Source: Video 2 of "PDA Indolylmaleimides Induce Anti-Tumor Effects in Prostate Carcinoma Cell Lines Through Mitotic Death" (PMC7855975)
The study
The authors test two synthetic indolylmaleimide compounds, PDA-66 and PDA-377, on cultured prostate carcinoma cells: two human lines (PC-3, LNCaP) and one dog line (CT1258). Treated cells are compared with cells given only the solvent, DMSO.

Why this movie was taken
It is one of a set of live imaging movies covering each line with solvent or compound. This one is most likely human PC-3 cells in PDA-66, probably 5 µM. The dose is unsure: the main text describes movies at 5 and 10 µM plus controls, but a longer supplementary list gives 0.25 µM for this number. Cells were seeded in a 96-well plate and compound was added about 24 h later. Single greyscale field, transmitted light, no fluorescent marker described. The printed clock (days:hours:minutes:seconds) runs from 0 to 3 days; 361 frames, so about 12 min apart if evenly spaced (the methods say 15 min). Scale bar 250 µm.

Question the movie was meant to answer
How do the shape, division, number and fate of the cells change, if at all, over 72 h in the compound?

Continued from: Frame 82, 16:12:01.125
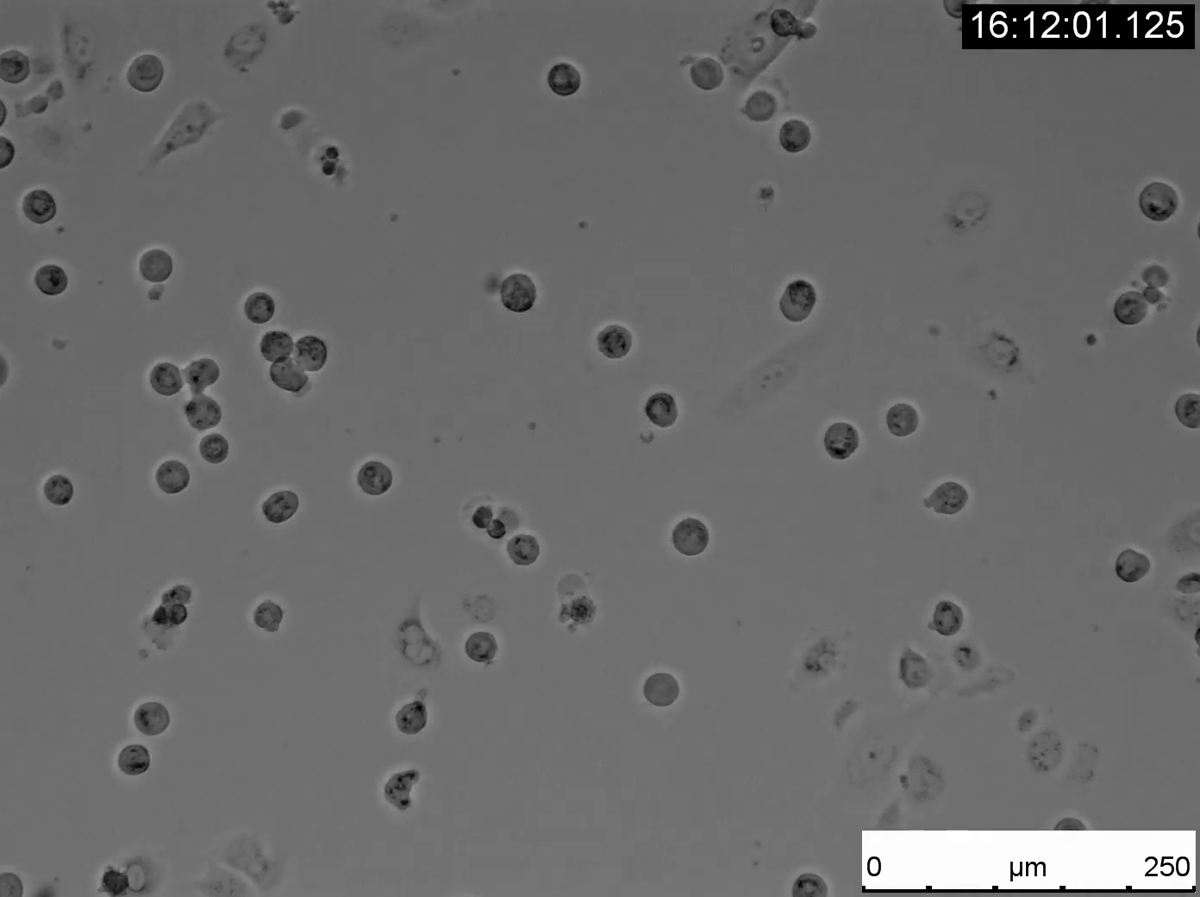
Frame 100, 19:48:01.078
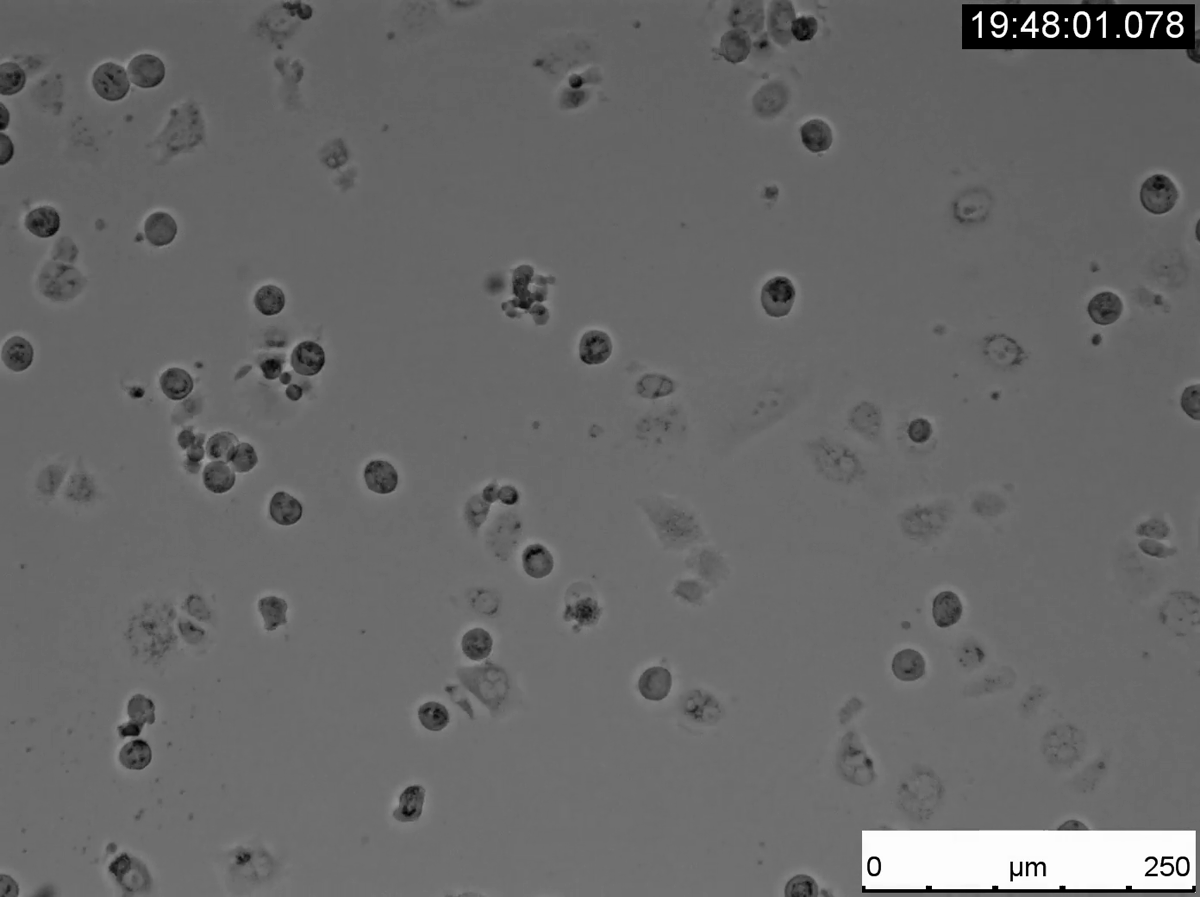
The arrest is now emptying: many cells leave it alive, dividing raggedly, then regaining adhesion. About thirty spheres remain, down from forty, while flat pieces multiply. The central sphere above the long, faint cell is lobed at 16:24, a cluster of small bodies at 16:36, and two unequal, flattened bodies by 17:24. A larger sphere below it pushes out a lobe at 16:24, smooths again, then breaks from 17:24 and later leaves about three attached parts. Breakup within half an hour, then an hour or so of spreading, fits mitotic exit with multiple or misplaced furrows, followed by integrin re-engagement.

The lower-left cell that had the plate weakens the death-in-mitosis reading: one product spreads broadly from 16:48, and by 19:12 two small ones are flat too. Its granular body may hold scattered micronuclei, but DNA is unlabelled.

Outcomes differ, since some products stay as dense knobs. The sphere left of centre fragments only by 19:48, so its fate is open. Entry continues: a flat cell at upper left rounds up by 18:36. The broad flat cell at the top rounds by 16:36 into an unusually large sphere, roughly 40 µm across, and breaks into several bodies by 19:24. Its round phase of about three hours is shorter than most here, but its exit is just as disorderly. I see no clearly normal division.

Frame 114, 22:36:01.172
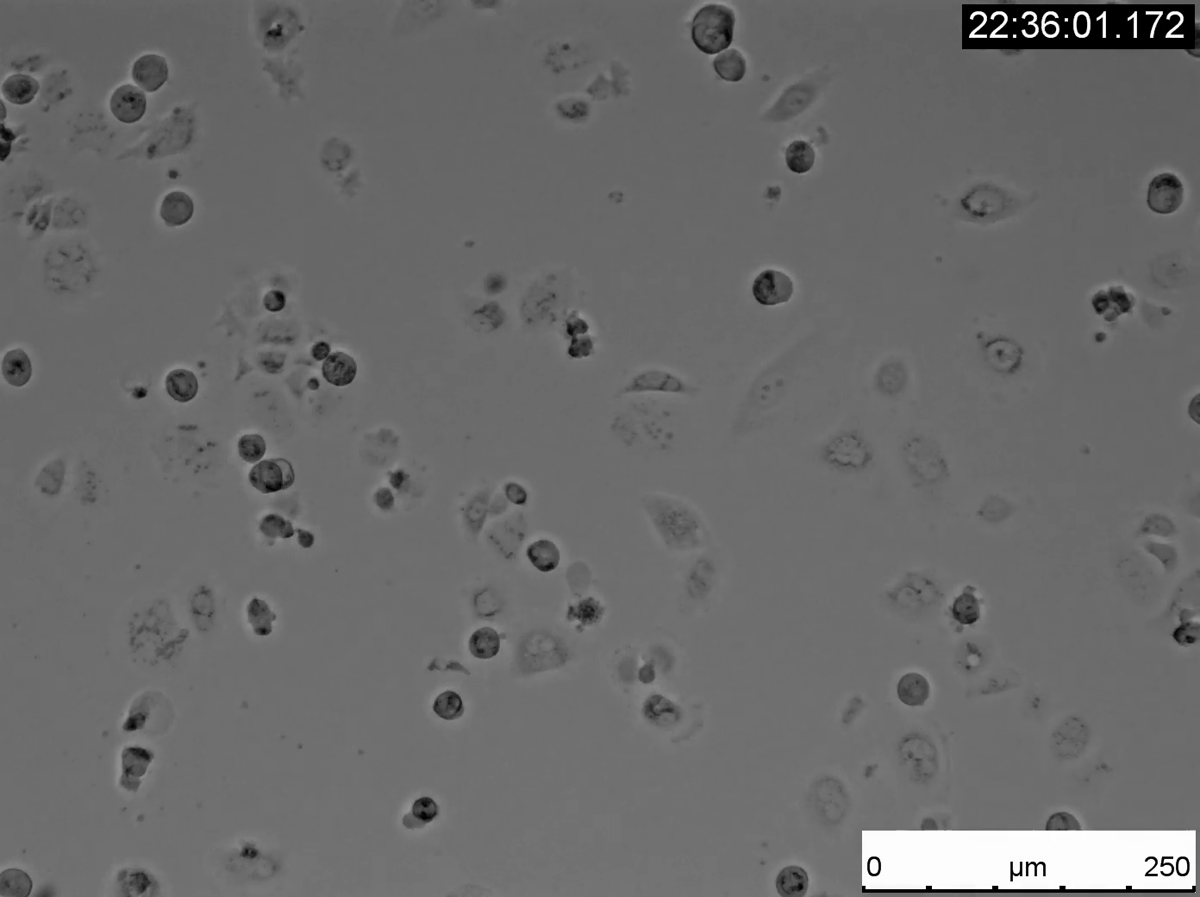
The arrested population keeps draining through asynchronous, disorderly exit: about 23 to 25 spheres remain, down from thirty, and I see no normal division. The sphere left of centre is intact at 20:48, a clump of several small bodies by 21:12, and has pale parts flattening around dense ones by 21:36. Furrows therefore probably cut along several axes within about half an hour, before adhesion returns. At least four more spheres break up separately, including one at the far left by 20:48 and two, near the centre and at the right, only by 22:36.

The clump whose fate was open now leaves one broad granular cell and one small one, so it re-spread. An older central product grows tapered ends, and a flat cell at upper right extends processes, so the cytoskeleton and adhesions still work in interphase.

Survival is uneven. One knobbly body below centre stays dense, and at lower left a dense remnant sits beside a pale, swollen disc, probably a dying cell with a failing membrane.

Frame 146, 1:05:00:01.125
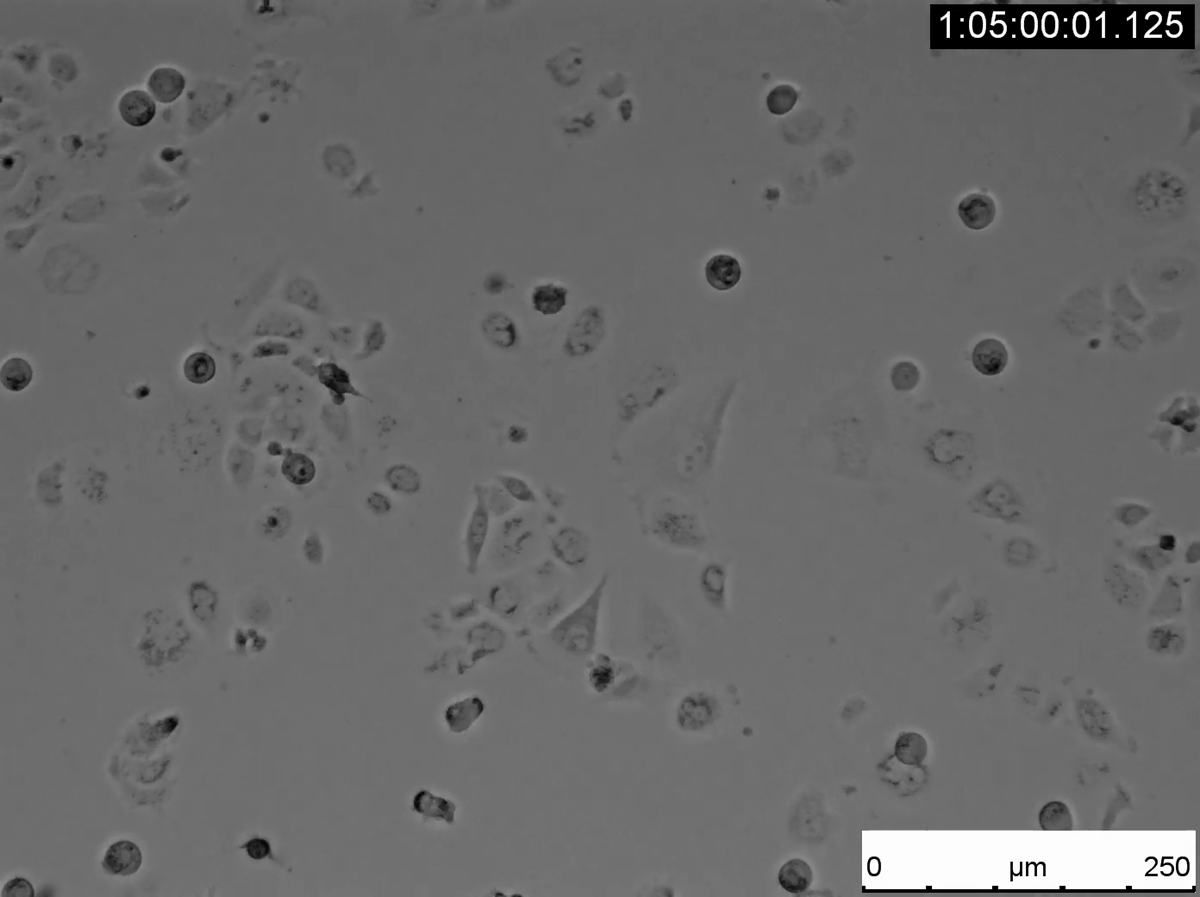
The system is splitting into opposite flows: old spheres exit raggedly and mostly reattach, while fresh flat cells still round up. About 15 spheres remain, though at least one loosely held sphere floated out of the field. In the central cluster, one sphere is intact at 23:36, a clump by 1:00:48, and flat parts lie there by 1:01:48, so adhesion again returns within an hour or two. The clump near the right edge becomes three or four attached pieces. Just above it, a sphere that broke up by 23:36 now leaves one broad, granular cell, suggesting regressed furrows and probably a multinucleate cell.

Three flat cells at upper right become spheres by 1:00:48, and one shows why they stall. Its nuclear outline is lost as it rounds at 23:48–1:00:12, a compact dense bar forms by 1:00:36, holds for about an hour, then loses its shape without any split. That is most likely a mitotic cell that gathers its chromosomes but never starts anaphase. The first to round, which had been extending processes, has stayed round about six hours, so the block persists after a day.

Survival stays uneven. The dense knobbly body at lower left fragments beside a pale disc by 1:04:00, probably late apoptosis with membrane failure. A broad, granular exit product left of centre, attached for hours, collapses into a dense body within 12 minutes at 1:05:00. Below the centre, a survivor grows a tapered process. I see no normal division.

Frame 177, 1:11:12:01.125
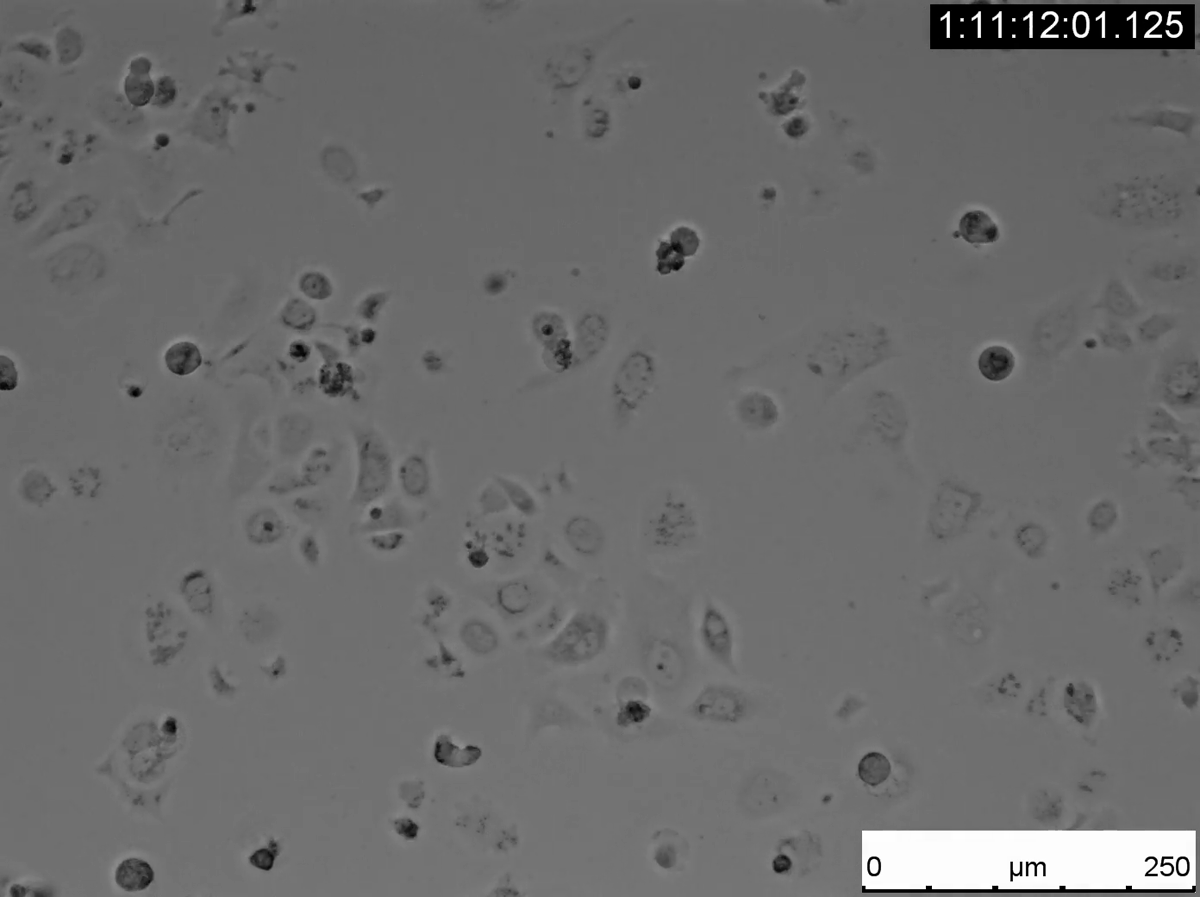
Exit from the arrest now outpaces entry: roughly seven spheres remain, down from about 15, and I see no flat cell clearly become a lasting sphere or divide normally. The isolated sphere above the centre, round for about a day, stays intact to about 1:07:00, buds a lobe by 1:08:00 and is a ragged, unequal clump by 1:11:12. One in the upper right breaks up by 1:09:00 and stays dense. One in the left cluster breaks up around 1:07:00 and probably leaves the granular, attached cell there. Two recently rounded cells at the right have not divided in eleven to twelve hours, though one is now lopsided and bears small blebs.

The lobed cell near the bottom, held in that state for many hours, splits by 1:05:48 into dense bodies and a pale part that spreads broadly by 1:07:48. So one cell can yield both dying and adherent pieces.

Regaining adhesion does not guarantee survival. A tapered central cell, probably an earlier exit product, loses its grip just before 1:06:48, collapses into a dense, knobbly body, then fragments. This fits apoptosis after abnormal mitosis, perhaps because missegregated chromosomes leave the cell unviable. Other products last: the granular cell at upper right, which formed after a sphere broke up, spreads to roughly 70 µm, suggesting a large, perhaps polyploid, survivor.

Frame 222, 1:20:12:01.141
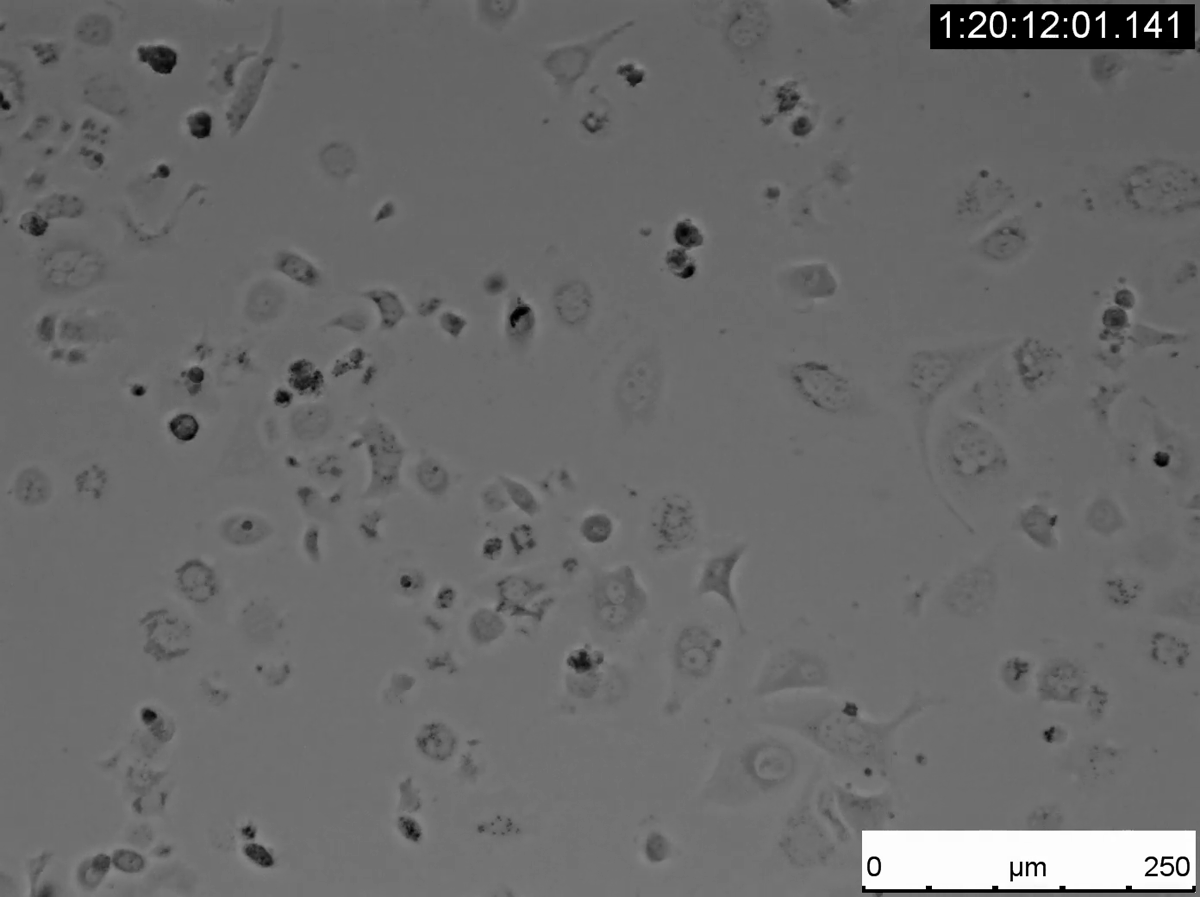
The prolonged mitotic arrest is almost cleared: the last long-held spheres leave it one by one without normal division, and only two or three compact round cells remain. The sphere at upper right breaks up by 1:12:24, and two granular, attached cells now lie there. The one below it stays round to 1:16:12, about 16 hours, then breaks at 1:16:24 into a large, granular part and at least one smaller part, both flattening within an hour, so its exit too was unequal rather than a simple slip. The left-hand sphere fragments only by 1:18:36 and so far leaves small dense bodies.

Not every long-held sphere need be mitotic. A smooth, pale one at lower right, a small attached cell until about 17:24, has been round for some 23 hours and re-spreads undivided between 1:17:36 and 1:19:00. It may be a poorly adhering product of an earlier exit.

A trickle of rounding continues: a flat cell below the left-hand sphere draws into star-like points, then rounds by 1:15:36, and a small central cell looks round toward the end. Both are small, so shrinkage or lost adhesion is as likely as mitosis.

Survivors regain motility. One grows a tail of roughly 120 µm, and several at lower right spread very broadly, probably as large, polyploid interphase cells. Meanwhile, the clump above the centre never flattens and is probably dying.

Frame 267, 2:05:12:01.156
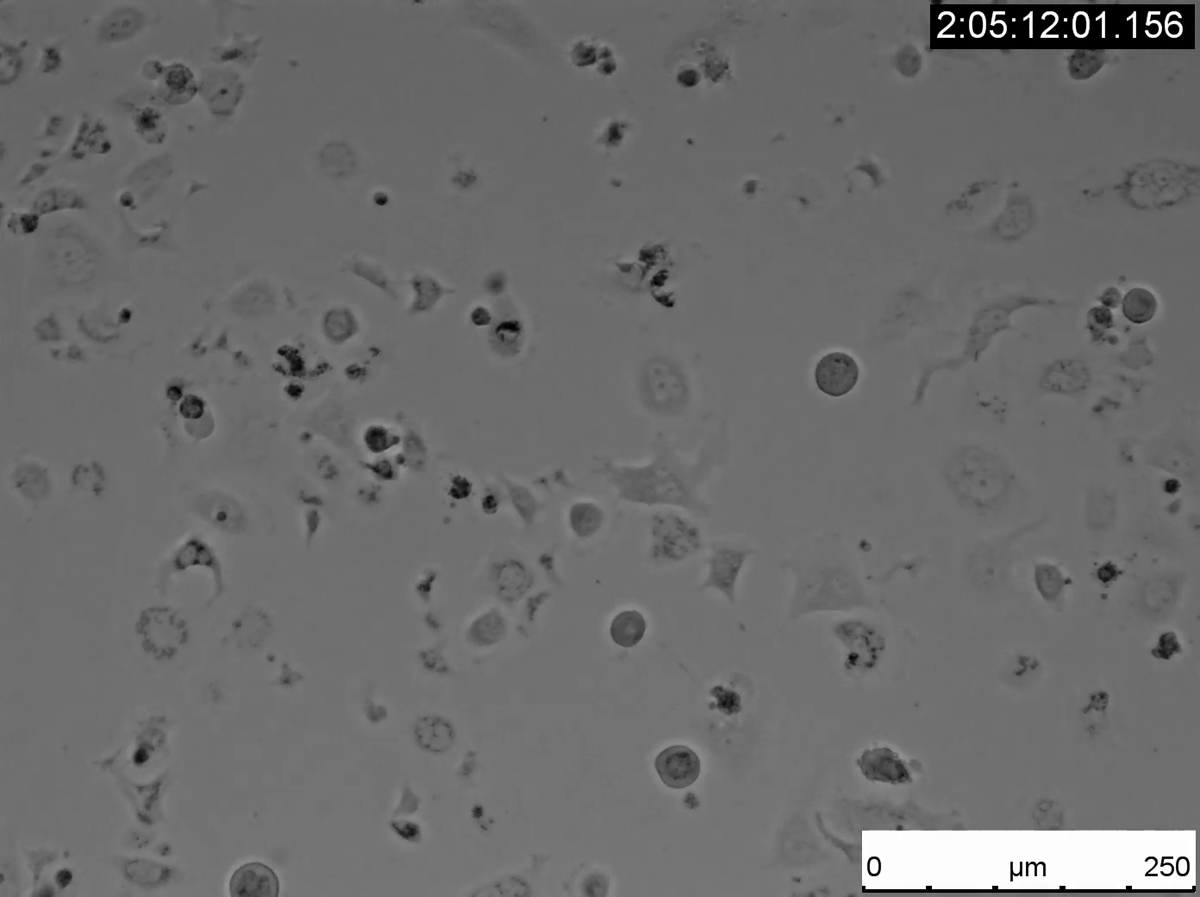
A second wave of rounding seems to be starting, now from large survivors. About five smooth spheres stand where only two or three compact ones remained. A broad, granular cell at lower centre rounds at 2:01:00. A tapered flat cell right of centre and one with a clear nucleus below the centre become spheres by 2:04:24, the latter leaving a thin retraction fibre. The three largest spheres measure about 33–36 µm, against about 25 µm for most in the first wave, so they are probably polyploid cells that slipped out of the first arrest and, lacking functional p53, re-entered the cycle; loss of adhesion remains possible. One of these, at the lower left, moves in and out at the field edge, so it is barely attached.

None divides normally. The right-hand sphere, present by 1:23:12, has lasted six hours, so the block probably persists. A sphere at the top edge, round by 1:21:24, breaks up by 2:02:12 after almost five hours, though partly out of view.

The small central cell that looked round earlier slowly flattens to an oval by 2:00:48 without dividing, favouring changing adhesion over mitosis.

Other survivors die or move. A granular attached cell left of centre collapses into a dense, knobbly body by 2:03:12, then sheds fragments, probably by delayed apoptosis, while a broad central cell crawls roughly 90 µm.

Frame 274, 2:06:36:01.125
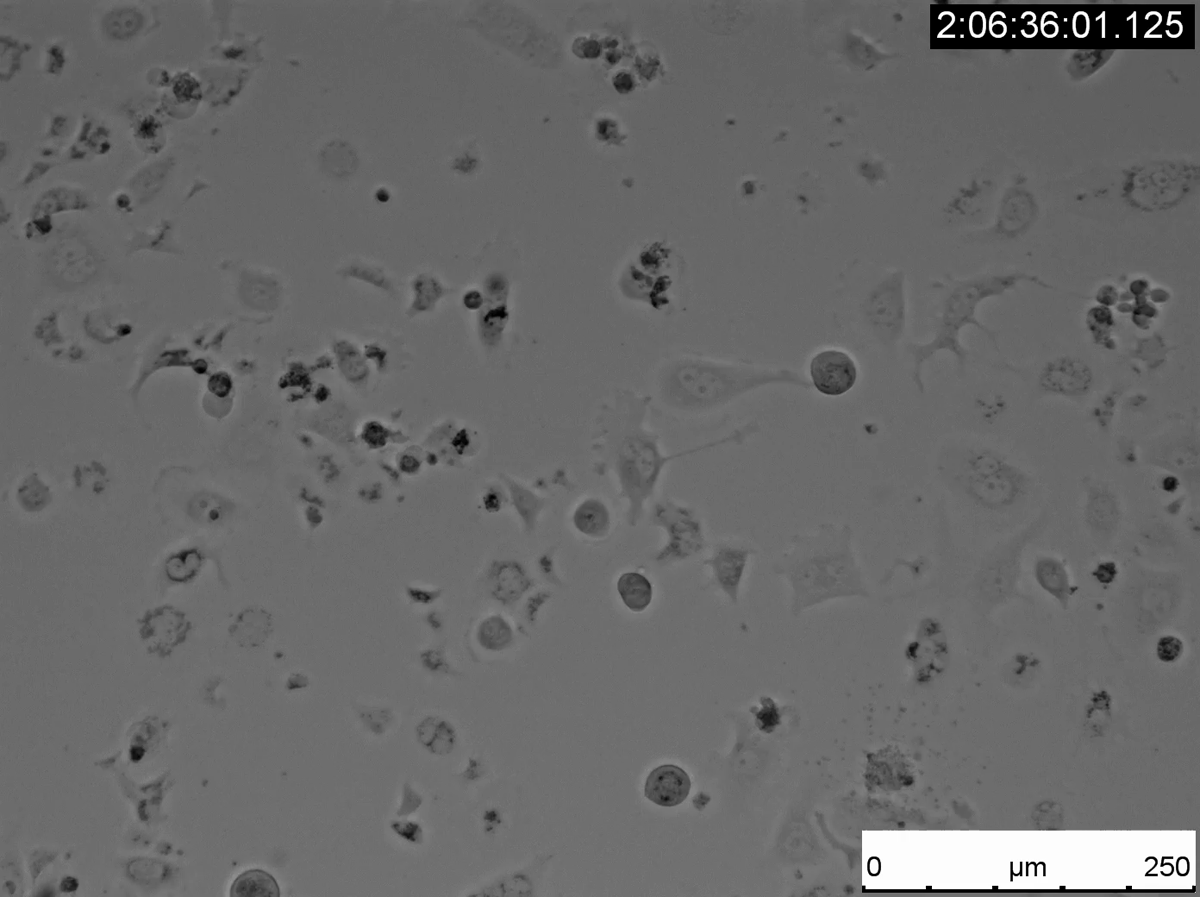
The second arrest wave is meeting the same fate as the first. The sphere nearest the right edge stays whole until 2:06:12, then becomes a clump of about half a dozen small bodies within 12 minutes. This abrupt breakup after hours of rounding suggests disorderly mitotic exit with furrows along several axes, perhaps from extra spindle poles in a polyploid cell. It could instead be apoptotic blebbing, and re-spreading would be the test. The other large spheres remain undivided, although the smaller one below the centre turns oval by 2:06:00.

A different death appears at lower right: a dense, ragged body loses its outline by 2:05:36, then sits in a spray of fine granules roughly 100 µm across. Its membrane has probably ruptured, most likely as secondary necrosis.

Survivors still remodel quickly. A rounded flat central cell stretches to about 110 µm, its process reaching a large sphere, while the cell below narrows and extends a thin process. Their actin and adhesions clearly work, and some microtubules may persist too.

